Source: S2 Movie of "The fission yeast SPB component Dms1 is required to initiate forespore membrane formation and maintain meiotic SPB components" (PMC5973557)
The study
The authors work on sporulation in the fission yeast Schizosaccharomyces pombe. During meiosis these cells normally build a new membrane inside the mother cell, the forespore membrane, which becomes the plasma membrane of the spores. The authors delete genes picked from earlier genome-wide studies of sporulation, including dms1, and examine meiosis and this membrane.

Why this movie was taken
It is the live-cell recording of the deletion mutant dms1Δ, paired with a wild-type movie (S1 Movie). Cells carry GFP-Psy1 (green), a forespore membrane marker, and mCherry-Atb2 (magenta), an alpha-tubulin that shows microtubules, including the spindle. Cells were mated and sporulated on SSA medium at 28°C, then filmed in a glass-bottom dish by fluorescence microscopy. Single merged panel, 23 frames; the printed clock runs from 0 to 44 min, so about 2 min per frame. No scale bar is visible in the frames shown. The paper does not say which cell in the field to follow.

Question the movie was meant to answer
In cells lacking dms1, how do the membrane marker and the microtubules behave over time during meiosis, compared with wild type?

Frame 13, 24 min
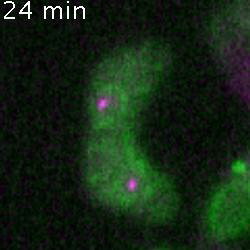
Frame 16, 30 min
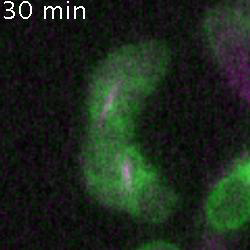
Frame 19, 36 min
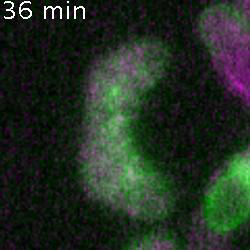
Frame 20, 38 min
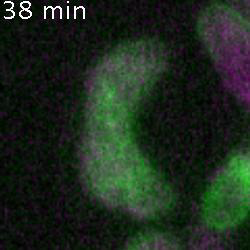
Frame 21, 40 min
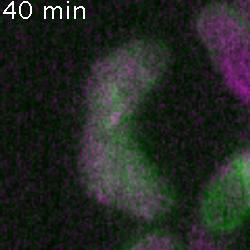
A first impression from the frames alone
The two meiosis II spindles invade each other's territory, and the lower one seems to span nearly half the cell as it disassembles. Seen: both Atb2 bars elongate from 28 min. At 32 min the inner half of the upper spindle runs to the convex side at the bend. By 34-36 min faint Atb2 from the lower spindle reaches the bend, with remnants on one line over nearly half the cell. Notes on the wild-type movie put its spindles at about a third of the cell, and apart. Known: overlong, meeting spindles are reported in a minority of dms1Δ cells (PMC5788524), so the phenotype itself is not new. Inference: the forespore membrane, or its leading-edge machinery, may normally act as a spacer or brake on the inner poles. Alternatively, pole bodies lacking Dms1 may fail to limit elongation. The consequence would be two inner nuclei brought together without any membrane between them.

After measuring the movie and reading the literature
Mutant's second-division spindles meet after starting close
In the one mutant yeast cell filmed, the two second-division spindles end up nearly nose to nose at the middle, a behaviour already published for this mutant, and here it may owe as much to the spindles starting close together as to any extra length or to the missing membrane.

The tests that would settle the cause, pole tracking and cells matched for starting distance in a membrane-less strain that keeps Dms1, cannot be run on these files. What follows rests on one mutant and one wild-type cell, in compressed merged video.

In the dms1-deletion zygote the two meiosis II spindles elongate and at 32 min lie almost nose to nose at the bend. A matched filter measures both at about 61 px, well above its null. The upper inner end reaches 0.55 of the tip-to-tip chord, the lower begins at 0.58, and they are about 2.7 um apart across the cell. By 34 min the detectable upper streak has left the bend. In 0 of 4 frames do they overlap, so mutual invasion is not seen.

The claim that the lower spindle spans nearly half the cell rests on faint spots. Its inward continuation exceeds chance at 34 and 36 min only, 2 of 16 frames (p 0.024 and 0.019, uncorrected), and is patchy, with an empty stretch beside the spindle body at 34 min. The spots are collinear with the spindle and are not simply green bleed-through, but a bend spot appears again at 40 min with another tilt. A single long spindle is possible, not shown.

The clearest difference between the cells is the start. At metaphase II the spindles are about 5.9 um apart in the mutant and about 10 um in wild type, at similar cell chord (scale inferred from Fig 1C). Close starts are not peculiar to the mutant: 2 of 5 fixed wild-type cells in Fig 4A are closer still, though 0 of 5 fixed dms1-deletion cells are (by eye). Near-ordinary spindles starting so close would almost touch. Against this, firm mutant length is about 10% above wild type as a chord fraction (0.33 against 0.30), Fig 1B lengths lean the same way, and my longer by-eye wild-type lengths failed a check and are withdrawn. I therefore rate geometry at 55% and the published overlength at 35%.

The membrane-as-spacer idea is untested. The one fixed dms1-deletion anaphase II cell, also lacking the membrane, has four separate nuclei, and starting distance is confounded between the movies.

The source paper prints this cell in Fig 1C yet calls spindles normal, citing Blyth et al. for the contrary view. Blyth et al. (PMC5788524) already report dms1-deletion spindles that elongate and meet centrally in about 20% of cells, with significantly longer meiosis II spindles. The phenotype is known; what remains is a caution to match starting separation.

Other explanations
1. The published dms1-deletion defect, overlong meiosis II spindles (about 35% as the main reason; both can act together). For: same genotype and look, about 10% longer here, population data significant. Against: a 10% difference in 1 cell each, inside the measurement error of faint spindles.
2. Loss of the forespore membrane as spacer or brake (about 5%). For: no membrane cups in the mutant, spindles apart in wild type. Against: 1 fixed membrane-less dms1-deletion anaphase II cell has four separate nuclei; start distance is confounded; no separating strain was filmed.
3. Late bend spot not part of the lower spindle but a cytoplasmic or pole-associated microtubule remnant (about 50%, for the 34-40 min remnants only). For: gap next to the spindle body at 34 min, seen again at 40 min with another tilt. Against: collinear at 34 and 36 min.
4. Noise, compression or bleed-through (about 10%, late spots only). For: compression blocks are visible and p values are uncorrected. Against: two consecutive frames, and the spots survive green subtraction. The 28-32 min bars are real.

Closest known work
NEAREST: PMC5788524 (Blyth et al. 2017; opened). Same: dms1-deletion, tubulin live imaging, late anaphase II spindles elongate and meet at the cell centre in about 20% of cells, with inner chromatids close; maximal meiosis II spindle length significantly increased (P=0.0177), most in overlapping cells; poles juxtaposed at the centre; role in nuclear spacing suggested. Different: here a membrane marker is present and the nuclei start close. LEFT AS NEW: only the caution that starting separation was not matched, from one cell; I did not see Blyth's figures or supplements, so they may address it.
PMC5973557 (source; opened): same cell in Fig 1C, meeting not remarked.
PMC7295595 (opened): wild-type meiosis II spindle dynamics ending with four distinctly separate poles; no dms1 in passages read.
PMC7712896 (opened): forespore membrane formation and closure; no membrane limit on spindles in passages returned.
PMC8435293 (opened): self-assembled spindles; no dms1 passage returned.

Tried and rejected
A 40% line-profile threshold gave broken lengths on faint spindles; replaced by an endpoint-searching matched filter with an inverted-contrast null. My by-eye wild-type lengths of 6.0-6.4 um failed a segment test along hand-drawn lines (0 of 20 fifths of the lower line below p 0.05, mostly misplaced relative to the filter fit), so they are withdrawn and the filter values used. I considered a short meiosis I spindle as a new dms1 phenotype (outermost signal about 0.63 of the chord in the mutant movie, about 0.90 in wild type) and rejected it: 1 cell each, and fixed wild-type cells span 0.27-0.70 in metaphase II separation while 5 dms1-deletion cells span 0.53-0.66. Frame differences show no repeated frames. Literature searches for a membrane limit on spindle length found none (titles and abstracts only).

